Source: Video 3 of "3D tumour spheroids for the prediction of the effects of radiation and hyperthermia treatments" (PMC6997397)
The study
The authors grow spheroids from human cancer cell lines in round-bottomed, ultra-low attachment wells, treat them 96 h after seeding with radiation, heating at 47 °C, or both, and follow them for three weeks. Heat is given as thermal dose (CEM43, equivalent minutes at 43 °C).

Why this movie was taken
It is cited as an example of combined radiation plus heating. The spheroid is most likely HCT116 (human colorectal carcinoma), seeded with 4000 cells. The caption gives no doses; the text suggests 2 Gy plus heat, possibly 120 CEM43, but this is unsure. A single panel shows phase contrast (grey) overlaid with propidium iodide fluorescence (orange-red), which marks dead cells; its brightness can also depend on depth and local chemistry. Images were taken every 4 h on an IncuCyte S3; the printed clock runs from 0 to 21 days after treatment. Scale bar 1.00 mm; field 4.34 x 3.25 mm. The paper does not explain the patterned background in the first frame.

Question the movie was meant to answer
How do the size, structure and propidium iodide staining of a spheroid change over time after combined treatment?

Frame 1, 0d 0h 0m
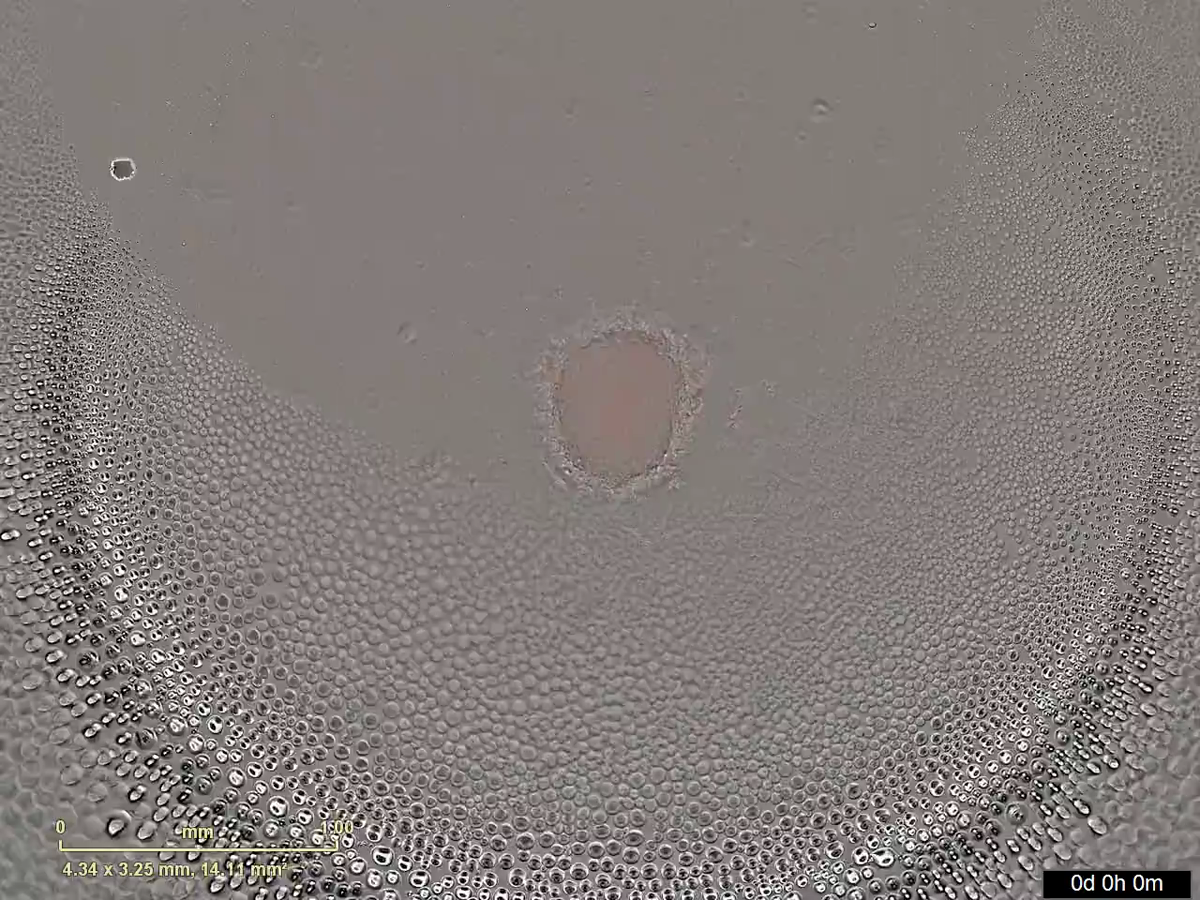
A tumour spheroid is a ball of cancer cells, here probably HCT116, that adhere to one another because the well surface gives them nothing to grip. Oxygen and nutrients enter only from the medium, so in spheroids of this size outer cells typically divide while deeper cells become quiescent, hypoxic or necrotic. The two treatments attack this structure differently: radiation breaks DNA, often killing cells only when they later attempt division and sparing hypoxic cells, whereas heat denatures proteins, kills more directly and hinders DNA repair. The movie asks whether any cells survive the combination and can rebuild the mass.

At clock zero the spheroid spans roughly 0.62 by 0.69 mm, including a ragged rim around a smoother body of about 0.47 by 0.52 mm. The rim is out of focus, so it probably belongs largely to the spheroid's own surface, and it cannot yet be read as cells coming loose. Propidium iodide, which enters cells with failed membranes, is weak and diffuse, strongest toward the middle. That fits some core death, perhaps predating treatment, but faint signal cannot show that the rest is viable, since dye may not have penetrated and lethally damaged cells can stay sealed for days. The surrounding rounded pattern is probably condensation after heating; many elements are too large for single cells and none is clearly labelled.

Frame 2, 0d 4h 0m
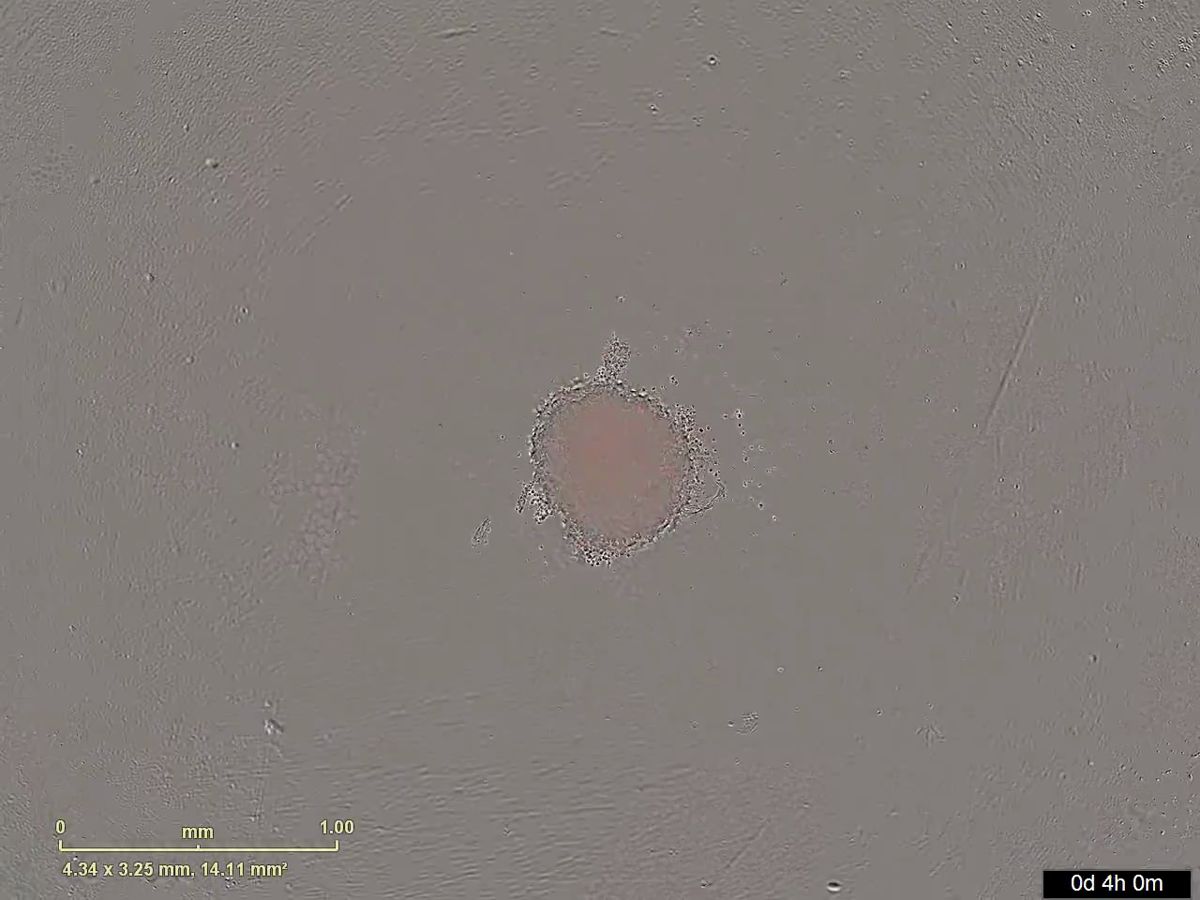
The spheroid has lost some weakly attached surface cells while the mass beneath stays together. Small rounded cells or fragments lie scattered along one flank, and loose clumps project from a beaded rim. Heat probably contributes by damaging the cytoskeleton and membrane proteins that support adhesion, although handling could equally have dislodged loose cells or debris already in the well. Four hours is early for most radiation deaths, which typically follow attempted division.

Propidium iodide signal is somewhat stronger and reaches a little further outward, consistent with more cells losing membrane integrity, but also with dye still diffusing inward.

The mass measures roughly 0.6 by 0.65 mm, close to its outline at clock zero, so it has neither grown nor collapsed. The surrounding pattern has almost vanished, which supports condensation rather than cells.

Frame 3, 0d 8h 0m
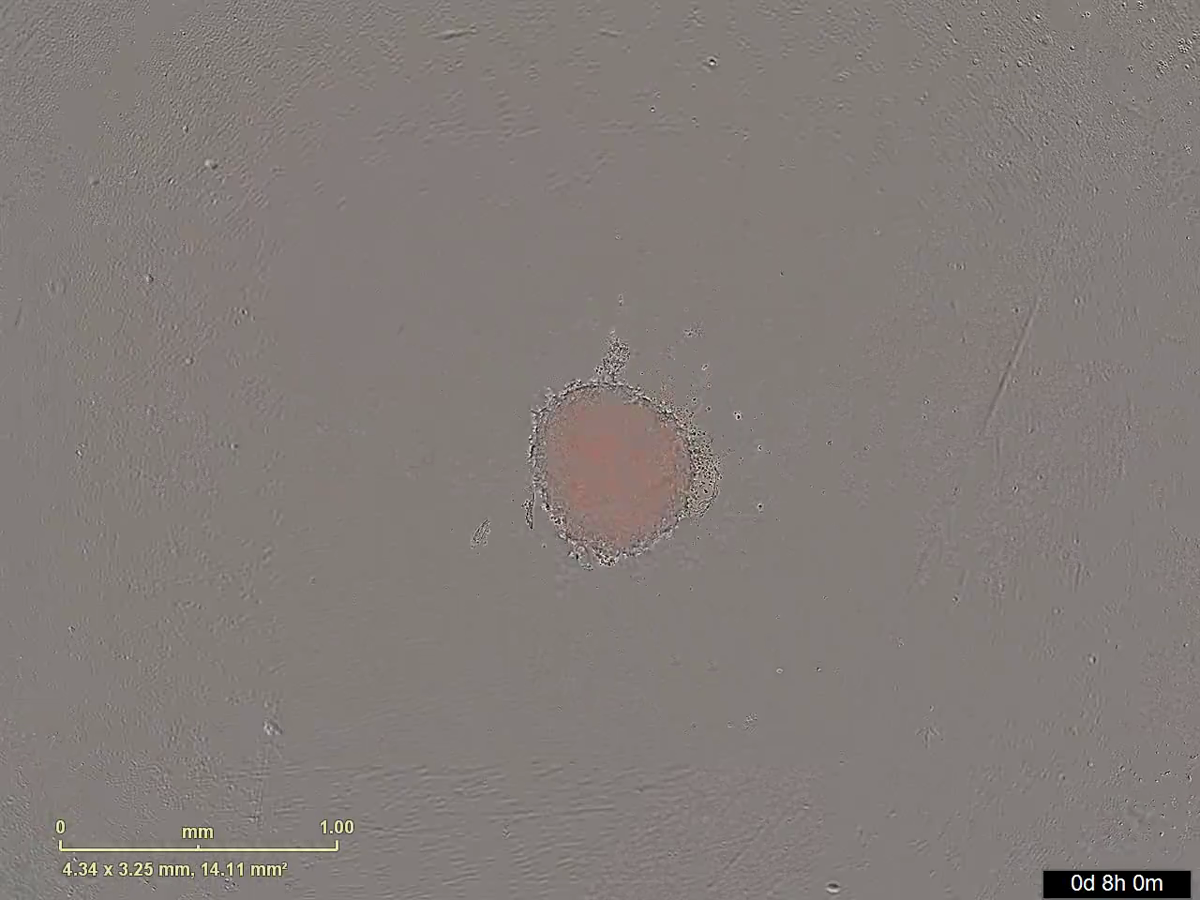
The spheroid's loose cells and fragments are now collecting against it rather than dispersing. Most of those scattered along one flank are gone from the open well floor, and a crescent of small rounded bodies lies against that side. Settling down the curved well bottom probably gathered them, though fresh shedding may have added to the cap and surviving cells could be re-adhering.

Inside, propidium iodide signal is moderately stronger and reaches closer to the rim, so more cells have probably lost membrane integrity, as expected from direct heat injury, although continued dye penetration would look similar. The cap is mostly weakly labelled, but this does not make it viable: sealed dying cells, or fragments with little DNA, would also stay dim.

The compact body keeps nearly the same diameter, so the spheroid shows neither net growth nor collapse.

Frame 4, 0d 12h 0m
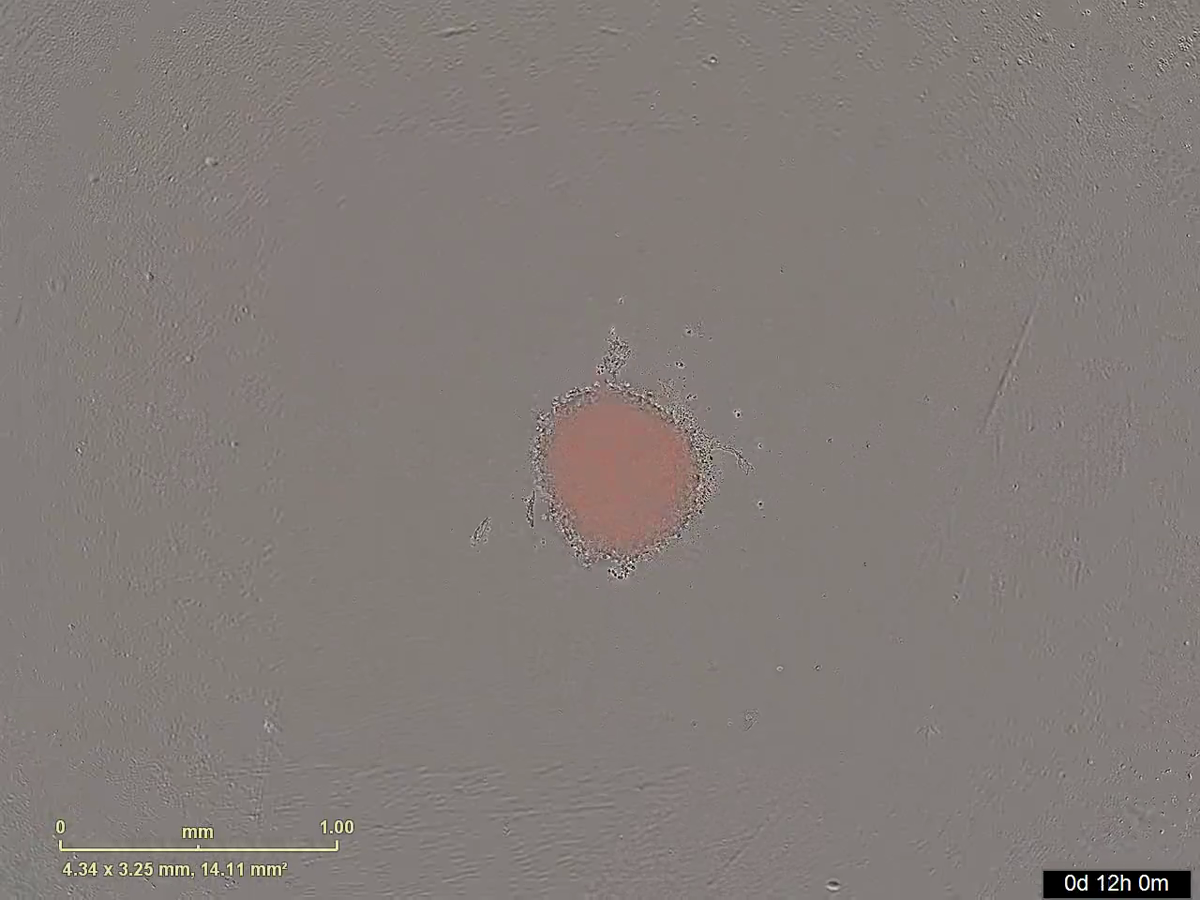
The spheroid's interior is losing membrane integrity faster than before, while its beaded surface changes little. Propidium iodide brightens by more than half in four hours and fills the interior more evenly, erasing most of the patchiness seen at 8 h. Continued membrane failure in heat-injured cells is the likeliest cause, though dye could still be reaching deeper cells that were already dead.

The rim of rounded bodies, beaded since 4 h, stays weakly stained, and it looks only slightly looser. It may hold cells with intact membranes, but a thin edge also adds less signal along the light path, and fragments may contain little DNA.

The crescent of loose material has narrowed against the rim, a thin strand now trails from that flank, and the outer clump is joined to the spheroid only by a slender bridge. Passive rearrangement of debris probably explains these changes better than migration. Overall diameter barely changes, so rising death signal has not yet become loss of the mass.

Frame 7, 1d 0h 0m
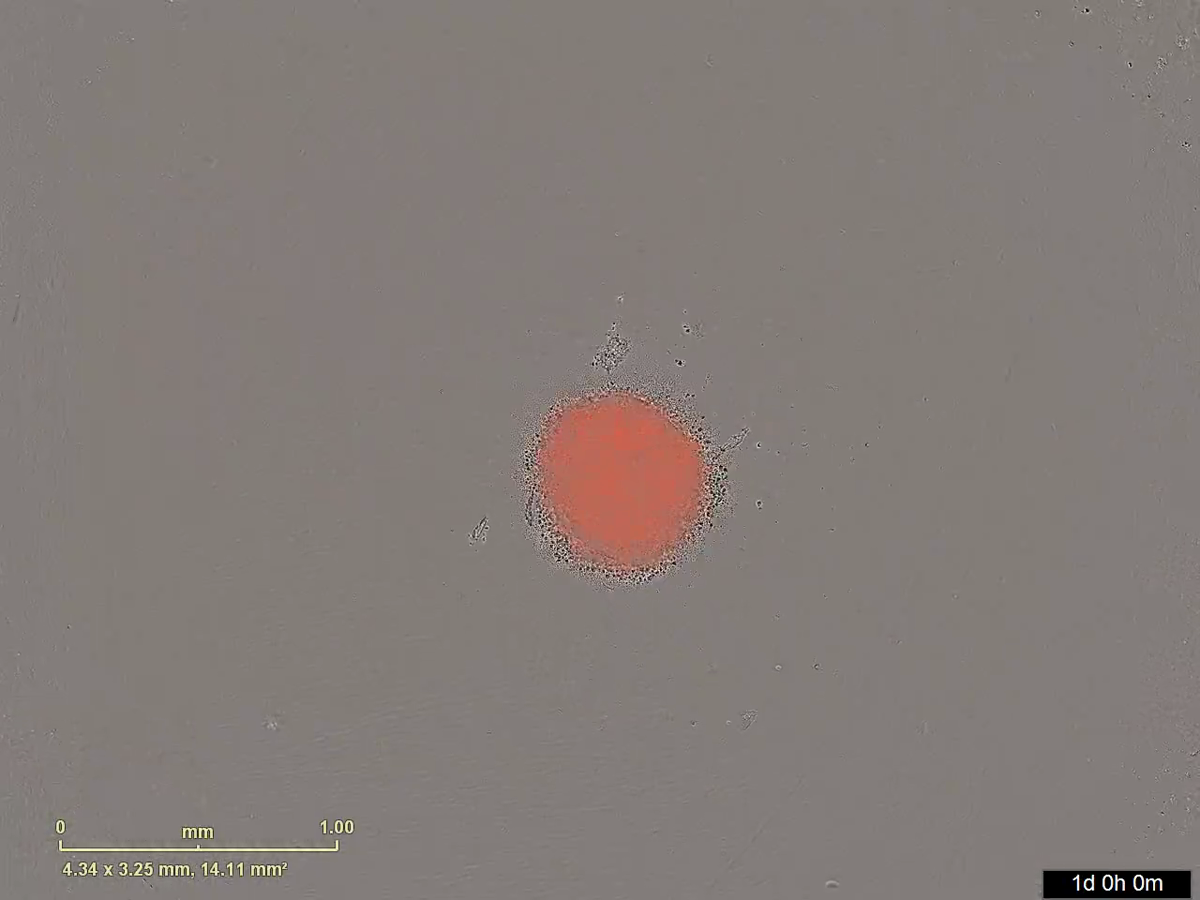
The treated spheroid is dying progressively, and death is probably now reaching its outer layers. Propidium iodide roughly triples across the body over these twelve hours, and the strongly stained zone widens from about 0.55 to 0.6 mm. Dye enters from the medium, so outer cells should have had access first. Their later staining therefore favours new membrane failure over slow penetration, although a brighter interior can also look wider through blur. Delayed death after heat injury, including apoptotic cells that eventually leak, would fit this pace. Radiation may contribute as damaged cells attempt division, but staining cannot separate the two.

The rim changes from coarse, beaded clumps into a broader collar, still mostly of cell-sized rounded bodies, with a fine haze outside it. Surface cells are therefore probably rounding up and detaching, with some debris shed beyond them. This widens the outline to roughly 0.7 mm without demonstrating growth. The side strand swings early, then holds, while the outer clump loses its bridge to the spheroid by 16 h but barely moves, supporting passive debris rather than migrating cells.

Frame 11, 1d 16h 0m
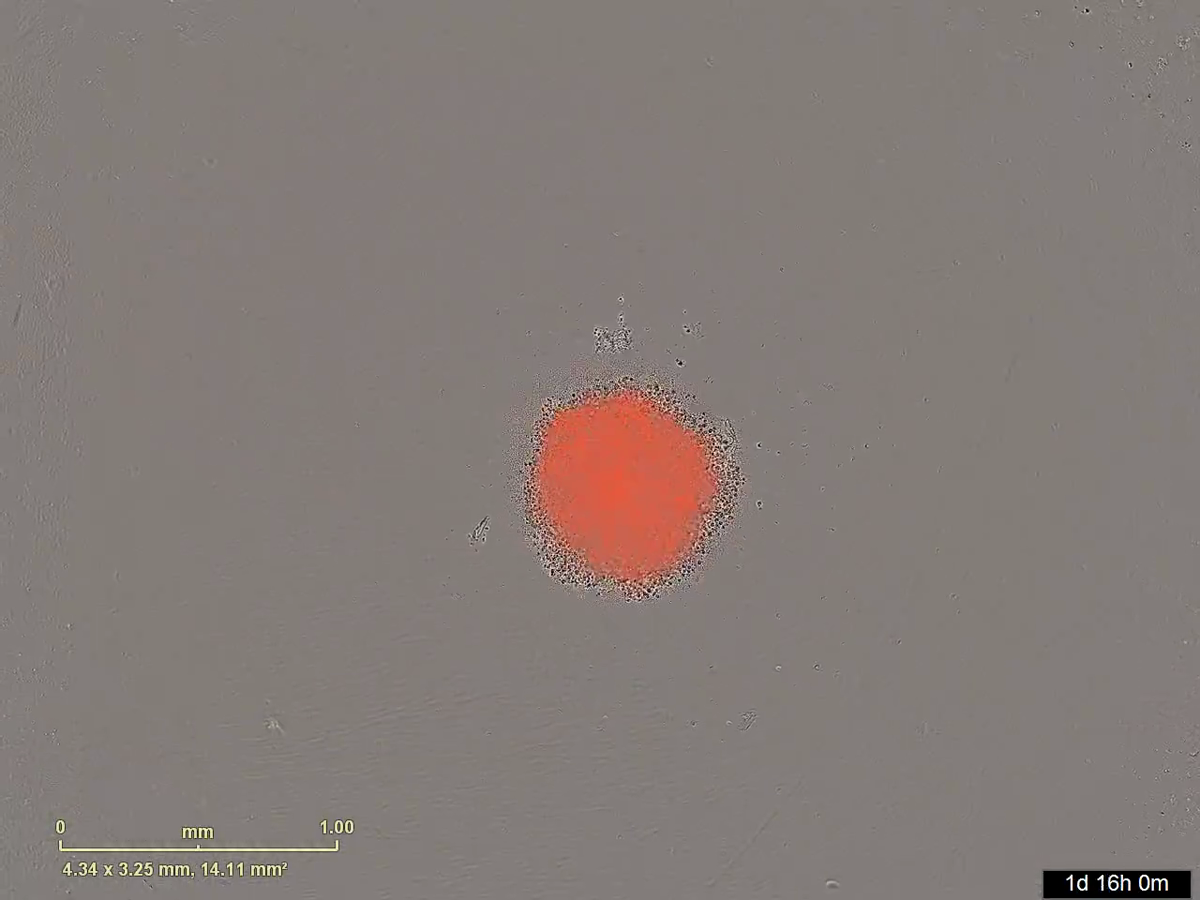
The spheroid is loosening outward while more of its cells lose membrane integrity. Propidium iodide brightens steadily over these sixteen hours, and its strong zone widens from about 0.6 to nearly 0.68 mm along its longest axis, with the brightest signal now near the middle. Ongoing death after heat injury, with some contribution from radiation, fits this pace, but the thicker centre and dye still reaching dead inner cells would also brighten it.

The whole outline expands from roughly 0.7 to 0.8 mm, mostly as the collar thickens into a packed layer of rounded, weakly stained bodies. Detaching cells take up more room, and a weakened mass may also slump and flatten, so this need not mean division. A fine haze lies outside the cell-sized bodies and is probably shed debris.

The side strand folds against the rim by 1 d 8 h, and the detached clump draws in its tail and becomes compact, probably through passive rearrangement.

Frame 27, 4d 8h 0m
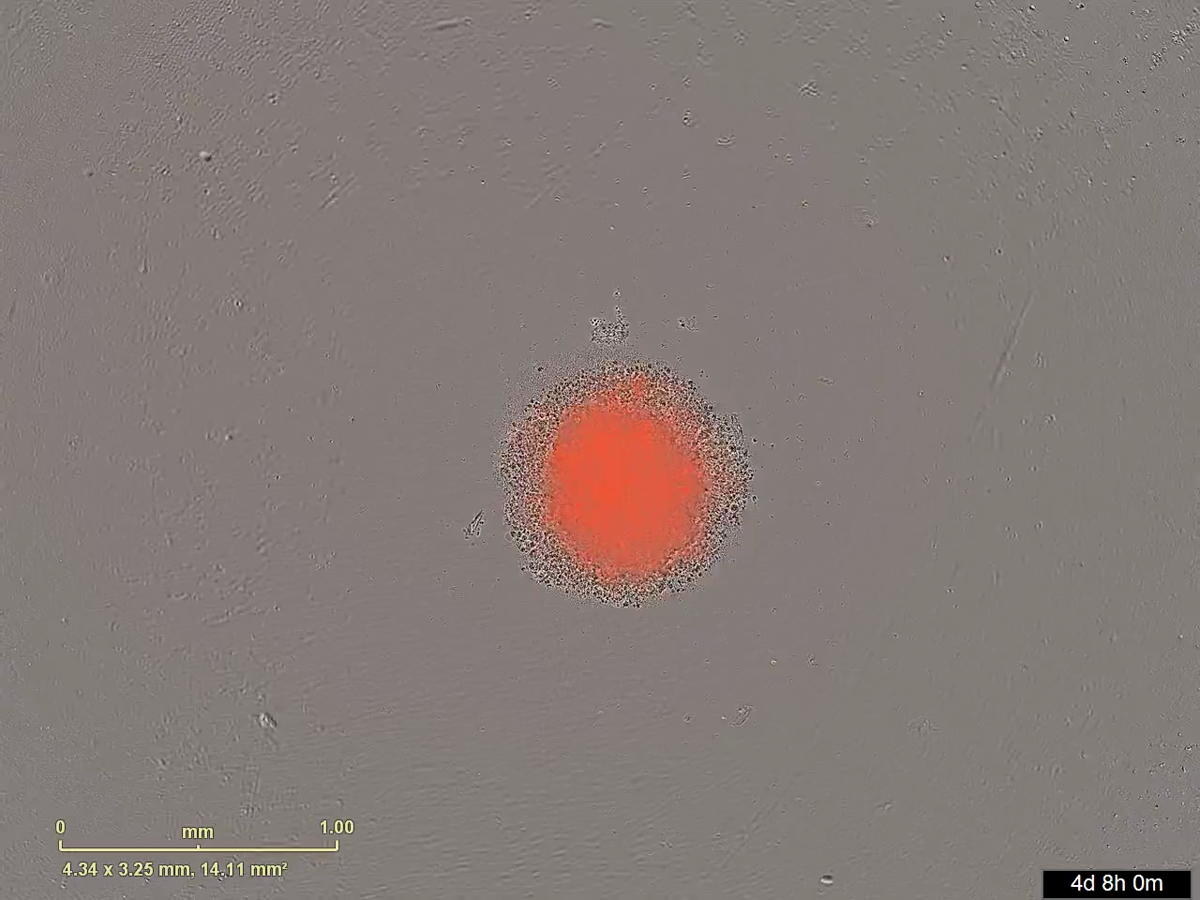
The spheroid's death signal reaches its peak and then begins to fall, while its weakly stained collar keeps spreading. Propidium iodide continues to brighten until about 3 d, by roughly a sixth in total, so membrane failure outlasts the first two days. The dense core stays near 0.64 to 0.68 mm until then and narrows to about 0.6 mm by 4 d 8 h as total signal slips back. Dead cells do not reseal, so this is not recovery of the stained cells. Probably the core's outer layers are loosening into the thinner collar, and dead cells may be losing DNA as nucleases degrade it.

The outline widens from roughly 0.8 to 0.9 mm, mostly early in the interval. By 3 d the collar protrudes unevenly beside a notch in the core, but by 4 d 8 h it forms a nearly even ring of cell-sized bodies. Slumping of shed cells would explain this, yet survivors dividing at the oxygen-rich edge could look similar. A granular rim does not decide the matter, because another spheroid filmed in this study has one while it clearly grows. The slowing of the expansion favours dispersal, so the wider outline is not yet evidence of regrowth.

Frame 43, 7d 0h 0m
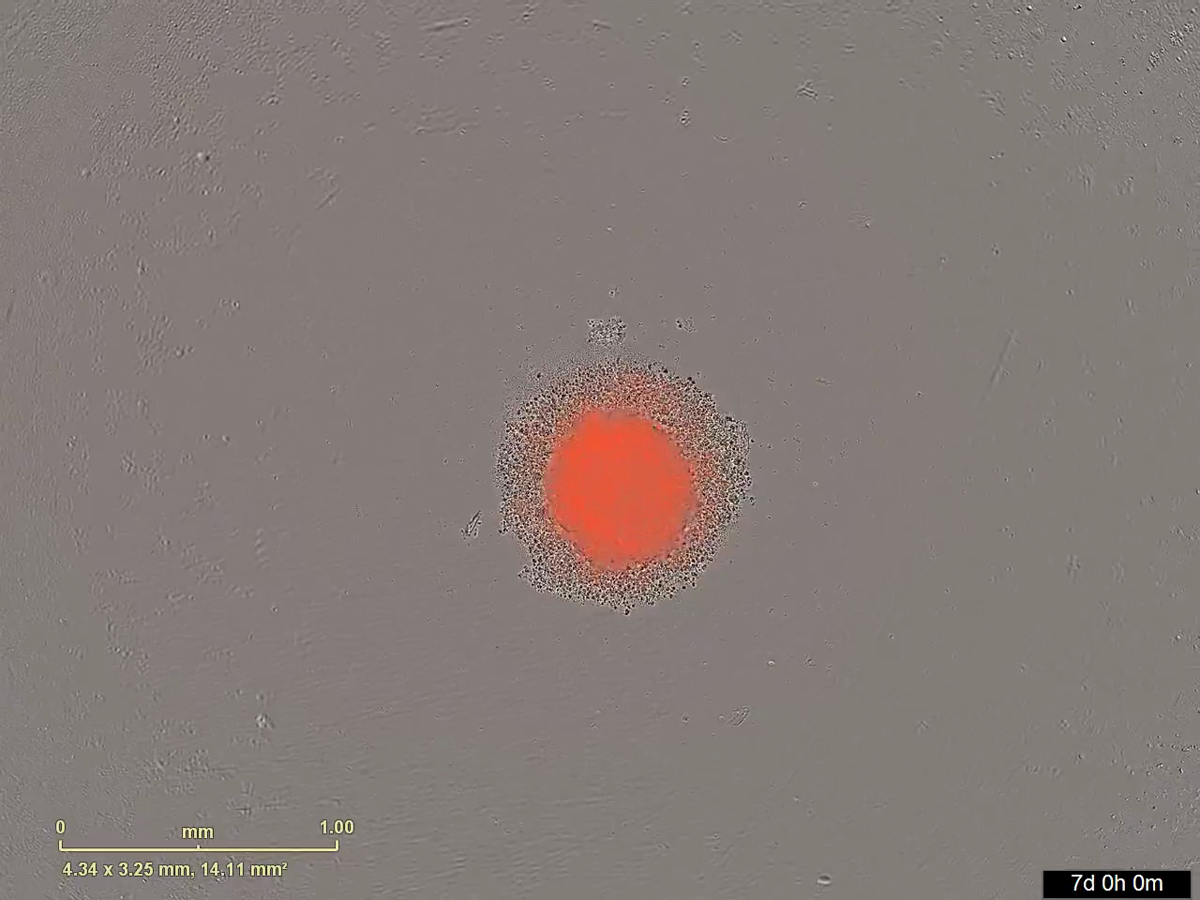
The spheroid is neither regrowing nor dispersing further: its outline stays near 0.9 mm for more than two and a half days while its densely stained core keeps shrinking, from about 0.6 to 0.55 mm. The loss is clearest on the side facing the detached clump, where a stained lobe gradually fades into a thin, speckled zone of the collar. Peripheral core cells may be loosening there, but propidium iodide also declines in the collar and in the spheroid as a whole, by about a tenth. Shedding alone would only move stained material, so DNA breakdown, or loss of dye signal, probably contributes.

The remaining core becomes more evenly bright and sharper-edged, probably a compact mass of dead cells still held together by residual contacts and matrix. Its staining could hide survivors.

The collar remains granular and its rim keeps much the same irregular shape. Sustained division there should have widened it: over about the same days, another spheroid filmed in this study expanded from roughly 1.1 to 1.3 mm. The stall therefore strengthens dispersal over regrowth as the reason for the earlier widening. A few dormant or slowly dividing survivors would still escape notice.

